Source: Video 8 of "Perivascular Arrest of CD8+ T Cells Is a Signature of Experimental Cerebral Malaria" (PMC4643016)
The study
The authors use two-photon microscopy through the thinned skull of living, anaesthetised mice to film T cells in the brain during malaria infection. They compare Plasmodium berghei ANKA, which causes experimental cerebral malaria, with P. berghei NK65, which does not.

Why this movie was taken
To look at T cells together with possible antigen-presenting cells in an ANKA-infected hCD2-DsRed x CX3CR1-GFP reporter mouse, day 7 after infection. Red: DsRed T cells. Green: CX3CR1-GFP cells (all microglia, subsets of monocytes, macrophages and dendritic cells); the ANKA parasites used also express GFP, so infected red cells may appear green. Cyan: blood vessels, labelled by intravenous quantum dots. Maximum intensity projections of the meninges, z step 2 µm; clock 0 to 17 min 34 s; scale bar 50 µm. Two panels show the same field; they are unlabelled, and the left looks smoother, possibly noise-filtered for tracking (unsure).

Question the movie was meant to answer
How do T cells move relative to the vessels and CX3CR1-GFP cells, and do the two cell types make contact, and for how long?

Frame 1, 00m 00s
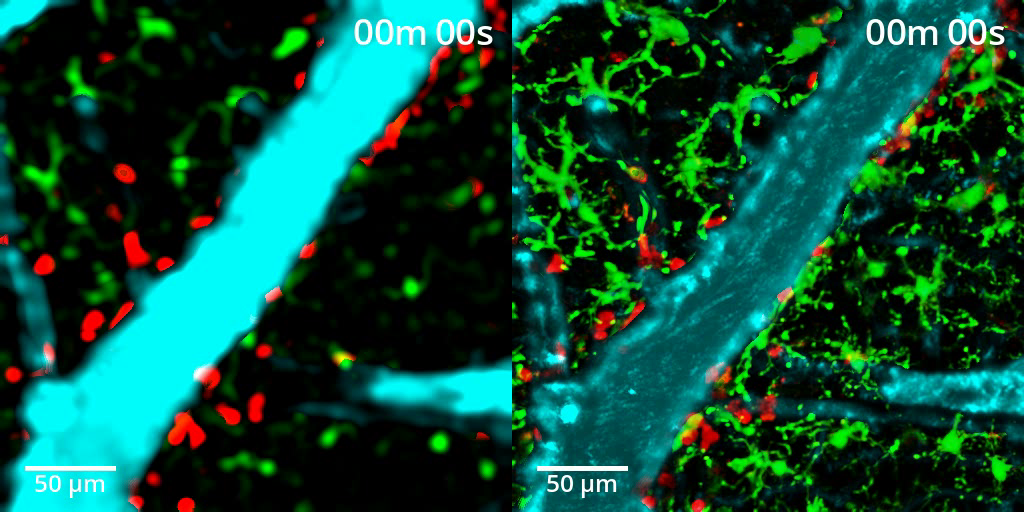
This is the surface of a living mouse brain seven days into ANKA infection, where blood, meninges and immune cells meet. A large vessel, probably a vein or venule about 50-60 µm wide, carries plasma labelled with quantum dots. Fine streaks along its axis in the less processed panel suggest that blood is still flowing, and narrower vessels lie nearby. Healthy meninges hold few T cells. In cerebral malaria, CD8 T cells are known to be recruited to brain vessels and to drive damage by recognising parasite antigen, which endothelium and myeloid cells can present.

Here dozens of DsRed T cells have already accumulated, many lining both flanks of the large vessel and others lying tens of micrometres away. Rounded and elongated shapes coexist, and elongation hints at crawling, though one frame cannot show movement. The CX3CR1-GFP cells include highly branched ones, probably microglia just under the pia, and compact ones beside the vessel that could be macrophages or monocytes.

Some T cells overlap GFP signal, but a projection stacks cells from different depths, so these are only candidate contacts; likewise, T cells at the vessel edge could be inside or outside the wall. The movie will test whether T cells patrol, arrest, or linger beside particular GFP cells.

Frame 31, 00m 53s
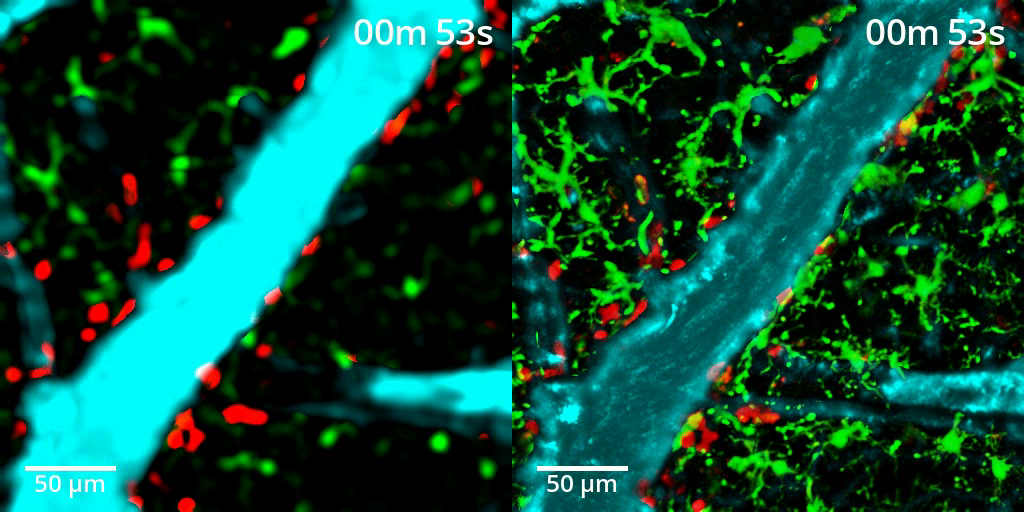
Over this first minute the T cells split into two behaviours: many along the large vessel stay almost still, while a few crawl. Those holding position on both flanks are probably anchored by integrins to endothelium or perivascular matrix. On the narrow branch leading into the large vessel, one T cell lengthens and advances about 9 µm toward the junction, roughly 10 µm/min, far too slow for free flow and so active crawling. The T cell nearer the junction rounds up, then stretches again with little net displacement. Beyond the opposite flank, two T cells meet and become indistinguishable in projection.

Elongated GFP bodies between the two branch T cells change within seconds, while microglial cell bodies stay fixed. They could be monocytes or infected red cells moving through that branch. One T cell near the side vessel loses much of its GFP overlap, but overlap persists in the cluster beside the large vessel. Candidate contacts thus differ in duration, though depth remains unresolved.

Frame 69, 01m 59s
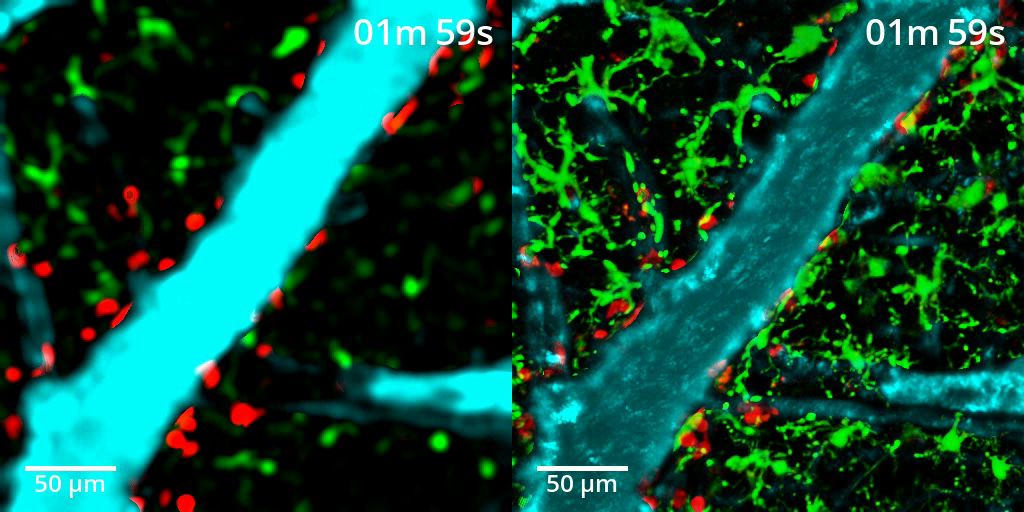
The branch T cells now slow and contract while the lumen beside them appears to stay busy. The leading T cell pulls in its long body by 01m 06s and then sits near the junction. The trailing one slows, shortens and rounds, shifting only a few micrometres. Crawling therefore seems to alternate with pauses, perhaps at integrin or antigen stops.

GFP material in the branch changes far faster, from a continuous strand tens of micrometres long to a row of short bodies within about 13 s. That supports passing cargo over microglial processes, probably infected red cells or monocytes distorted by scanning. If so, the T cells are holding on while flow continues, but their side of the wall is unresolved.

Beyond the opposite flank, the merged T-cell pair compacts without separating. Most cells lining the large vessel hold position, and GFP overlap persists in the nearby cluster and at one T cell farther along the same flank. These candidate contacts now last about two minutes, though crowding alone could maintain them.

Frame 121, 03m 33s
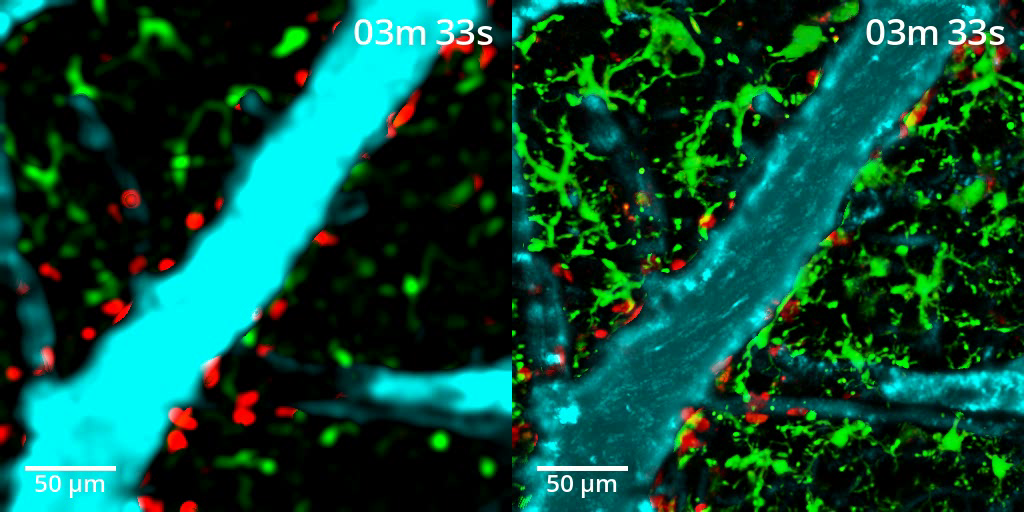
T cells now divide further into movers and holders. Beyond the opposite flank, one T cell breaks out of the merged group: it pushes a narrow extension outward by 02m 13s, detaches by about 02m 53s, and ends roughly 20 µm away along one edge of a thin, dim vessel that the group straddles. Two lobes stay behind, so the "pair" was probably at least three cells. In the side vessel region, another T cell tracks toward the large vessel, covering about 19 µm, most quickly at the end. Both speeds, near 10-15 µm/min, fit crawling, perhaps along vessel walls.

On the branch, the two T cells mostly hold position. A third, compact one about 10 µm across stands between them in a single view at 02m 13s. It could be a passing T cell that caught for seconds, or, since a dim DsRed trace lingers at that spot, a cell shifting in depth. GFP material in the branch vanishes, returns and vanishes again, which strengthens the case for blood-borne cargo.

The flank cluster changes shape but stays, and its GFP overlap, like that of the T cell farther along, now exceeds three and a half minutes. That fits stable contact, though separation in depth remains possible.

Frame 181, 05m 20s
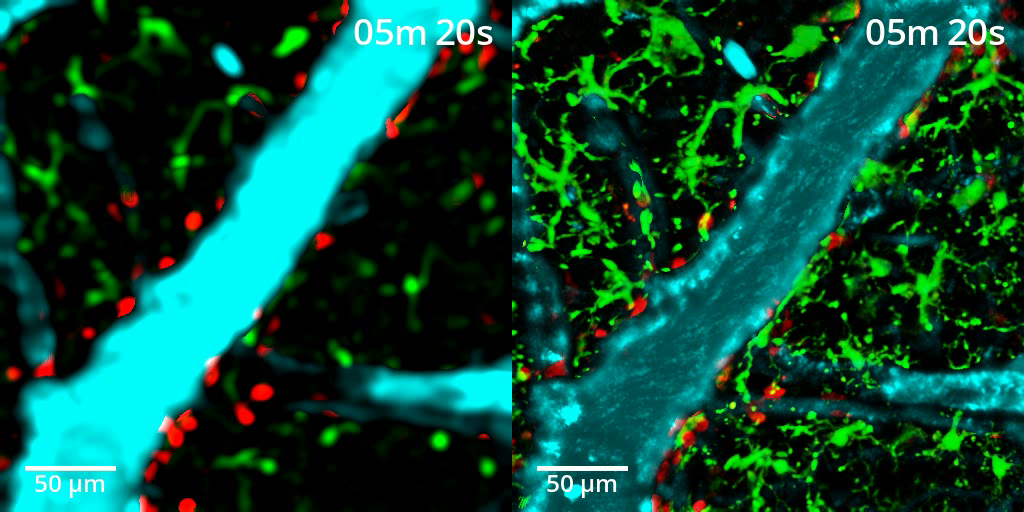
T cells now crawl in opposite directions along one small vessel. The escaped cell continues along one edge of the dim vessel, away from the large one, covering about 25 µm in under two minutes (about 14 µm/min) and dimming into a thin streak. On the other edge a fainter T cell goes the opposite way, about 10 µm between 04m 00s and 05m 20s. Drift with the blood or one shared gradient would not send them both ways, so each cell probably steers by local wall cues. Of the two lobes left behind, one shifts about 6-8 µm and they part. In the side vessel, the advancing T cell gains about 10 µm more by 04m 53s, then dims, while a neighbour beside the vessel moves about 12 µm in parallel.

The flank cluster loosens into a chain along the large vessel's edge, so "stable" describes the group better than its members, although GFP overlap there persists beyond five minutes. The upper branch T cell instead stays fixed while GFP bodies beside it rearrange between nearly every view, so that overlap probably means brief passing encounters. By contrast, the T cell between branch and large vessel keeps its GFP overlap throughout, a stronger candidate for sustained contact with a resident cell.

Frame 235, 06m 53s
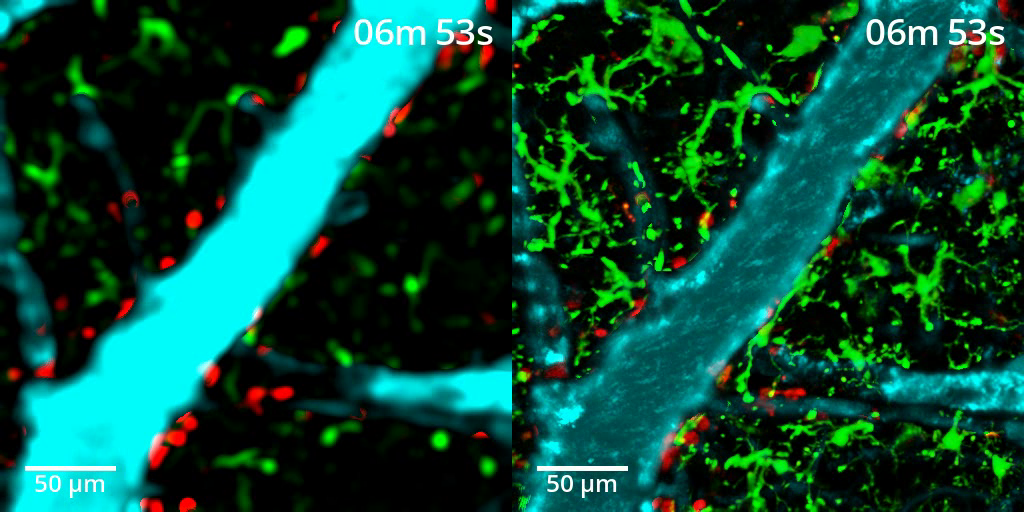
T cells now engage the small vessels one at a time. At the short vessel bend beneath an arching, branched CX3CR1-GFP cell, a thin DsRed trace fills out into a compact T cell by about 06m 00s, is largest at 06m 40s, then shrinks back. It probably crawled around the bend or changed depth. Its closeness to the arch lasts over a minute, but a vessel wall may separate them. In the vessel leading there, a bright plasma-labelled body about 20 µm long is present in one view, at 05m 20s, and trains of GFP bodies fill the same stretch in the next. It was therefore passing material, perhaps a clump of tracer, rather than a lasting plug.

Beyond the opposite flank, the two remaining T cells move in tandem, about 11-12 µm each (7-8 µm/min), and line up on the edge of the dim vessel opposite to the one the escaped cell took. A shared vascular track probably guides them.

The upper branch T cell stays anchored. GFP signal stays inside its DsRed rim even when cargo nearly clears, so its overlap may be more lasting than the passing encounters I suggested. A GFP cell may lie against it, or the T cell may itself express CX3CR1, as effector CD8 T cells can (PMC4667439). The T cell between branch and large vessel keeps its overlap, now nearly seven minutes.

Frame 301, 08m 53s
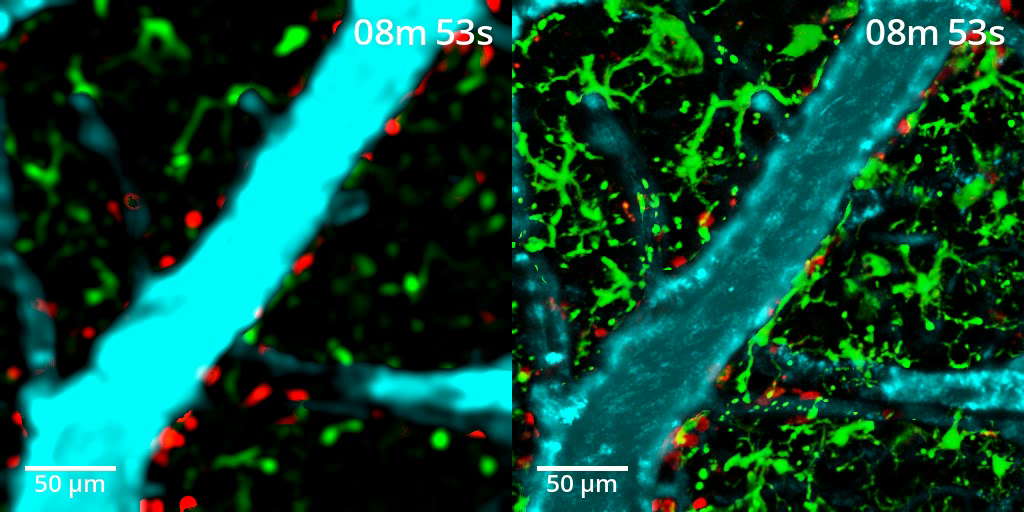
T cells keep crawling along vessel walls, but neighbours no longer move together. On the far flank of the large vessel, one slides about 12 µm along the edge (about 6 µm/min), mostly before 08m 13s. The tandem pair separates: the front cell goes on about 8 µm while the rear one stretches nearly in place. On the other edge of the same dim vessel, another T cell, visible from about 07m 07s, crawls back toward the large vessel by about 10 µm. Local adhesion and guidance therefore probably govern each cell, even on a shared track.

The T cell at the bend moves out from under the arching CX3CR1-GFP cell toward the large vessel, is still visible beside it at 08m 13s and is lost by 08m 26s, so closeness to the arch itself lasted less than two minutes. Another, just past the branch junction, gradually dims, perhaps by changing depth.

The upper branch T cell stays anchored while GFP bodies alternate between strands and short pieces, sometimes on both sides of it. It may sit within the lumen without blocking it. GFP overlap persists in the flank cluster and at the T cell between branch and large vessel, now nearly nine minutes, favouring selective, prolonged association over uniform arrest.

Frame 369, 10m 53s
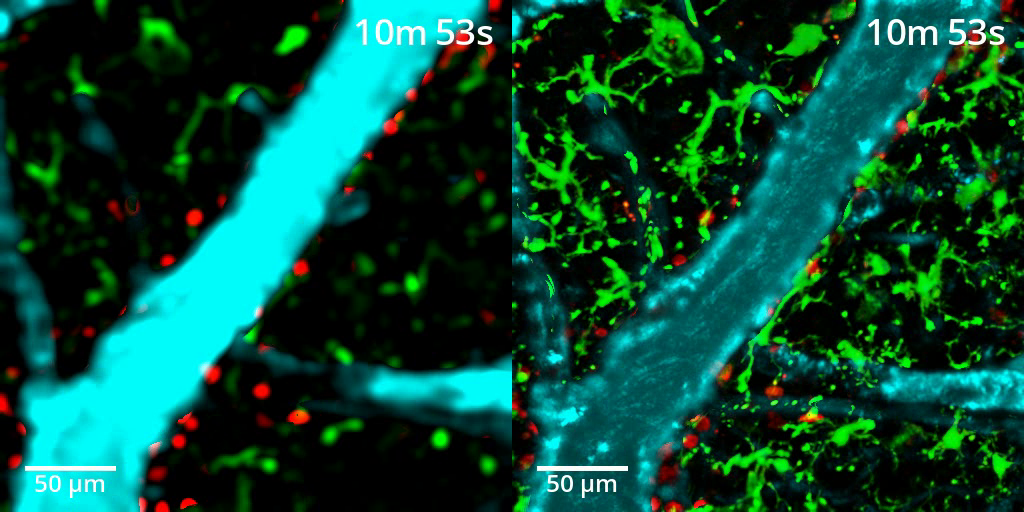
T cells of the flank cluster now separate from one another, and their long GFP overlap ends. By 10m 13s the crowded mass is becoming a string of rounded cells along the vessel edge. The bright overlap, still clear at 09m 46s, has shrunk to a speck by the end, and the GFP signal there fades too. Either the GFP cell moved or changed depth, or contact broke as the T cells parted. This corrects my reading of a persistent association there: it lasted about ten minutes, not indefinitely.

The front cell of the former tandem pair crosses the dim vessel from one edge to the other, about 11 µm: between 09m 20s and 10m 13s its DsRed shrinks on the first edge as it grows on the second. It then rounds up and gains GFP overlap, which could be a new stop at a CX3CR1-GFP cell or passing blood cargo. The T cell heading back toward the large vessel gains about 13 µm more and dims, while the rear cell rounds in place. Farther along the far flank, more T cells line up at the wall.

The T cell between branch and large vessel keeps its overlap, nearly eleven minutes now, and remains the strongest candidate for sustained contact.

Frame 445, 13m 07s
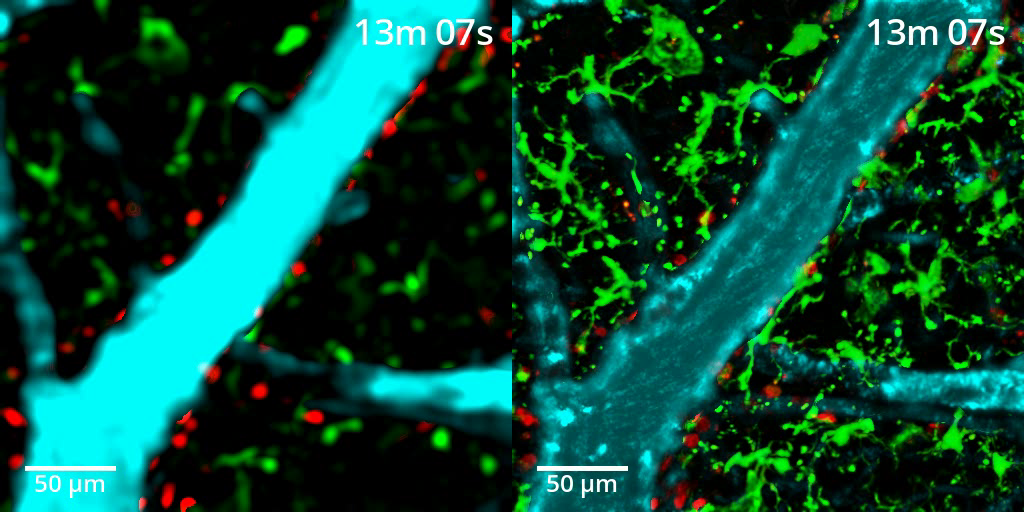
A T cell appears to travel down the branch toward the large vessel in stops and starts. At 11m 46s bright DsRed pieces are strung along the upper branch, as expected if a cell moved while the stack was being taken. At 12m 00s a rounded T cell about 11 µm across lies just below the anchored upper one, about 20 µm farther down. It shifts only about 3 µm by 12m 13s, reaches the junction about 12 µm on by 12m 27s, and is gone by 12m 40s. Arrival, brief hold and onward travel fit weak adhesion or slow rolling with the flow, and they suggest that the branch drains into the large vessel, although views 13 s apart cannot prove it is one cell. The anchored cell stays throughout, so the same vessel seems to support both fleeting and lasting attachment.

Beyond the opposite flank, the front cell of the former tandem pair loses most of its GFP overlap, elongates and moves about 9 µm along the dim vessel, mainly after 12m 13s. Its stop therefore lasted only a few minutes, whereas the rear cell remains in place. Farther along, another T cell emerges dimly from 12m 53s. At the end of the loosened flank cluster, another T cell slides along the wall. The T cell between branch and large vessel still keeps its overlap, beyond thirteen minutes.

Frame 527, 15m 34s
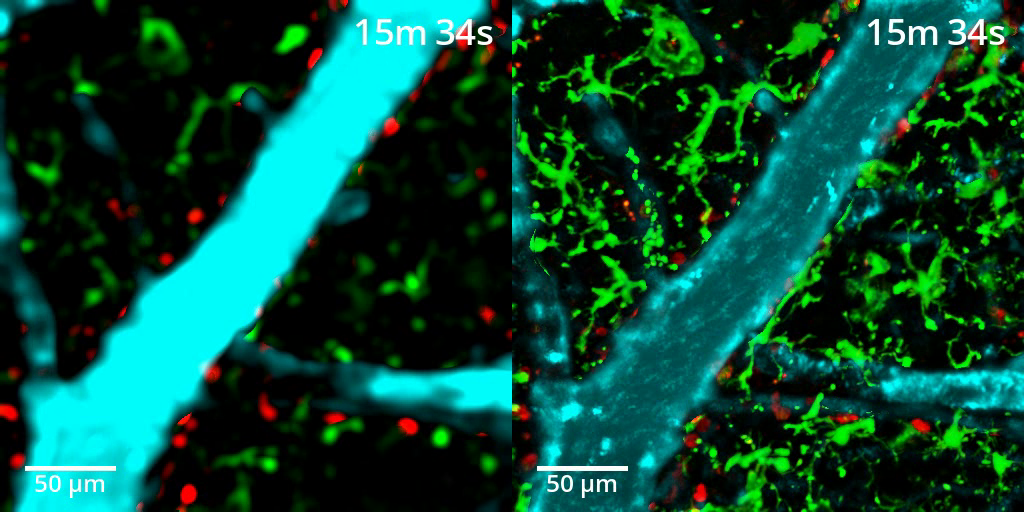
T cells beyond the opposite flank restart their crawl along the dim vessel, which suggests that their stops were reversible. The rear cell, rounded until about 14m 14s, elongates and shifts about 10 µm across the vessel's line; the front cell advances about 11 µm, mainly after 14m 14s. A third T cell, only a dim patch at first, brightens and grows roughly 50 µm ahead by 14m 14s, and moves about 8 µm toward them. Its gradual brightening fits rising from another depth better than being caught from flow. Along the large vessel, one T cell appears on one flank from about 13m 33s and another is lost from the opposite flank, so occupancy of the wall turns over.

In the branch, the anchored upper T cell remains, faint but in place, while GFP bodies go from sparse to crowded around it and down to the junction from about 14m 40s. Infected red cells may be slowing or bunching there, though their changing arrangement argues against a fixed plug.

The T cell between branch and large vessel retains GFP overlap beyond fifteen minutes, with only its shape changing, consistent with prolonged contact.

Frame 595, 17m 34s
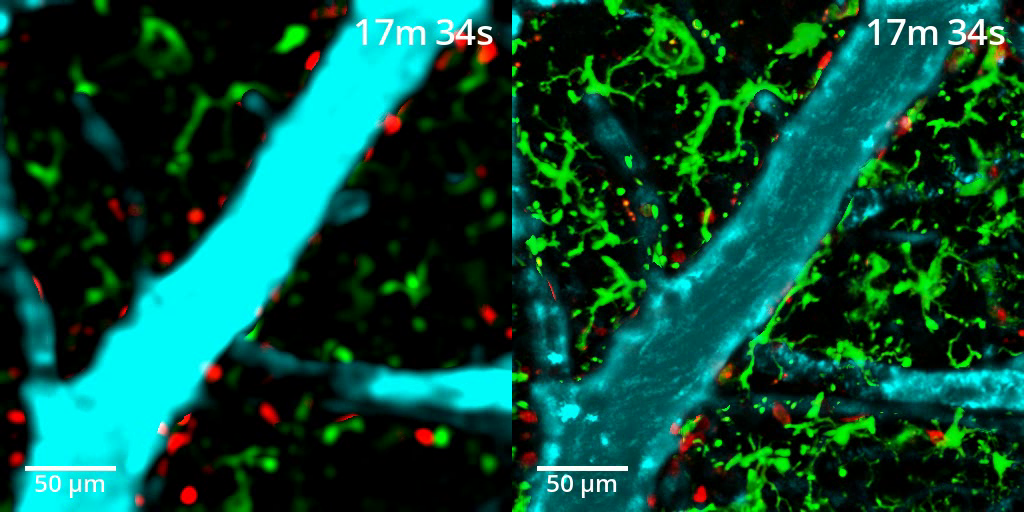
T cells end the movie still divided between crawling and holding. On the dim vessel, the third T cell reverses away from the others and moves about 11 µm, mostly after 16m 27s, ending against a compact CX3CR1-GFP cell. This is a new candidate contact, under a minute old and too brief to tell approach from chance. The front cell of the former pair flattens into a thin, dim streak, probably squeezing along the wall or leaving the imaged depth, while the rear cell settles within a few micrometres. Along the large vessel, one T cell crawls up the wall and joins the remaining flank cluster by about 17m 07s, so the group gains members as well as losing them.

GFP bodies in the branch crowd again, then thin out from about 17m 07s. The bunching was therefore reversible, further evidence against a plug. The anchored T cell remains despite this traffic. A slender DsRed streak in the side vessel, seen only at the end, could be a T cell passing in flow.

The T cell between branch and large vessel overlaps a process of the arching CX3CR1-GFP cell throughout all 17.5 minutes. That favours prolonged contact, but the projection cannot prove touch or antigen recognition.

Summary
In ANKA-infected meninges, T cells divide between holding and slow crawling around vessels and CX3CR1-GFP cells. At 00m 00s, DsRed T cells are dense along both flanks of the large vessel, probably held by adhesion; in this disease parasite-specific CD8 T cells are known to arrest or crawl slowly on both surfaces of brain vessels (PMC5131904). Crawlers reach roughly 6-15 µm/min, far below free flow, and alternate movement with stops. One breaks from a group by about 02m 53s along a dim small vessel, where later T cells move in both directions and cross between edges, so flow alone does not steer them. The flank cluster loosens from about 05m 20s into separate cells after 10m 13s, so local retention is reversible. In the branch, one T cell slows early and then holds to the end, although its signal fades. Another appears to pass it between 11m 46s and 12m 27s, in steps toward the large vessel. GFP bodies there rearrange within seconds, probably infected red cells in blood. Branched CX3CR1-GFP cell bodies, probably microglia, mostly stay in place, so T cells meet a largely fixed network.

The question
The movie answers partly. T cells both hold and crawl along or beside vessels, although the projection cannot show which side of the wall they occupy. Candidate contacts with CX3CR1-GFP cells vary: under two minutes beneath the arching cell (from about 05m 33s), about three minutes on the dim vessel (from about 09m 46s), and about ten minutes in the flank cluster. The T cell between branch and large vessel is the strongest case: it overlaps a process of the arching cell from 00m 00s to 17m 34s, more extensively once it rounds. A holder on the large vessel's opposite flank and one near the side vessel's mouth also keep some overlap throughout. Yet another holder, beside the branch junction, stays put with almost none, so arrest does not require visible overlap. Touch, GFP cell identity and antigen recognition remain unproven.

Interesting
1. A large CX3CR1-GFP cell away from the large vessel begins with a wide open loop, which closes by about 06m 40s, leaving a small dark centre. Specks in the DsRed channel lie there from the start. It could be a spreading macrophage with autofluorescent lysosomes, or one holding earlier T cell debris. The shape change is clear, its meaning very uncertain. Inspect single planes and stain for lysosomes and dying T cells.

2. Total DsRed area falls by about half, but the number of separate DsRed objects stays near 35-40. T cells that stay put dim steadily, whereas new arrivals at 12m 00s and 15m 34s are bright and GFP falls only about a tenth. Bleaching therefore probably explains most of the decline, not departure. Confidence is moderate. Track deeper volumes with a bleaching control.

3. GFP bodies in the branch bunch and clear repeatedly, most clearly from 14m 40s to 17m 07s, beside the anchored T cell. Adherent T cells might impede local blood flow. Confidence is moderate for the intermittency, low for causation. Use fast line scans, a parasite-specific label, and integrin blockade.

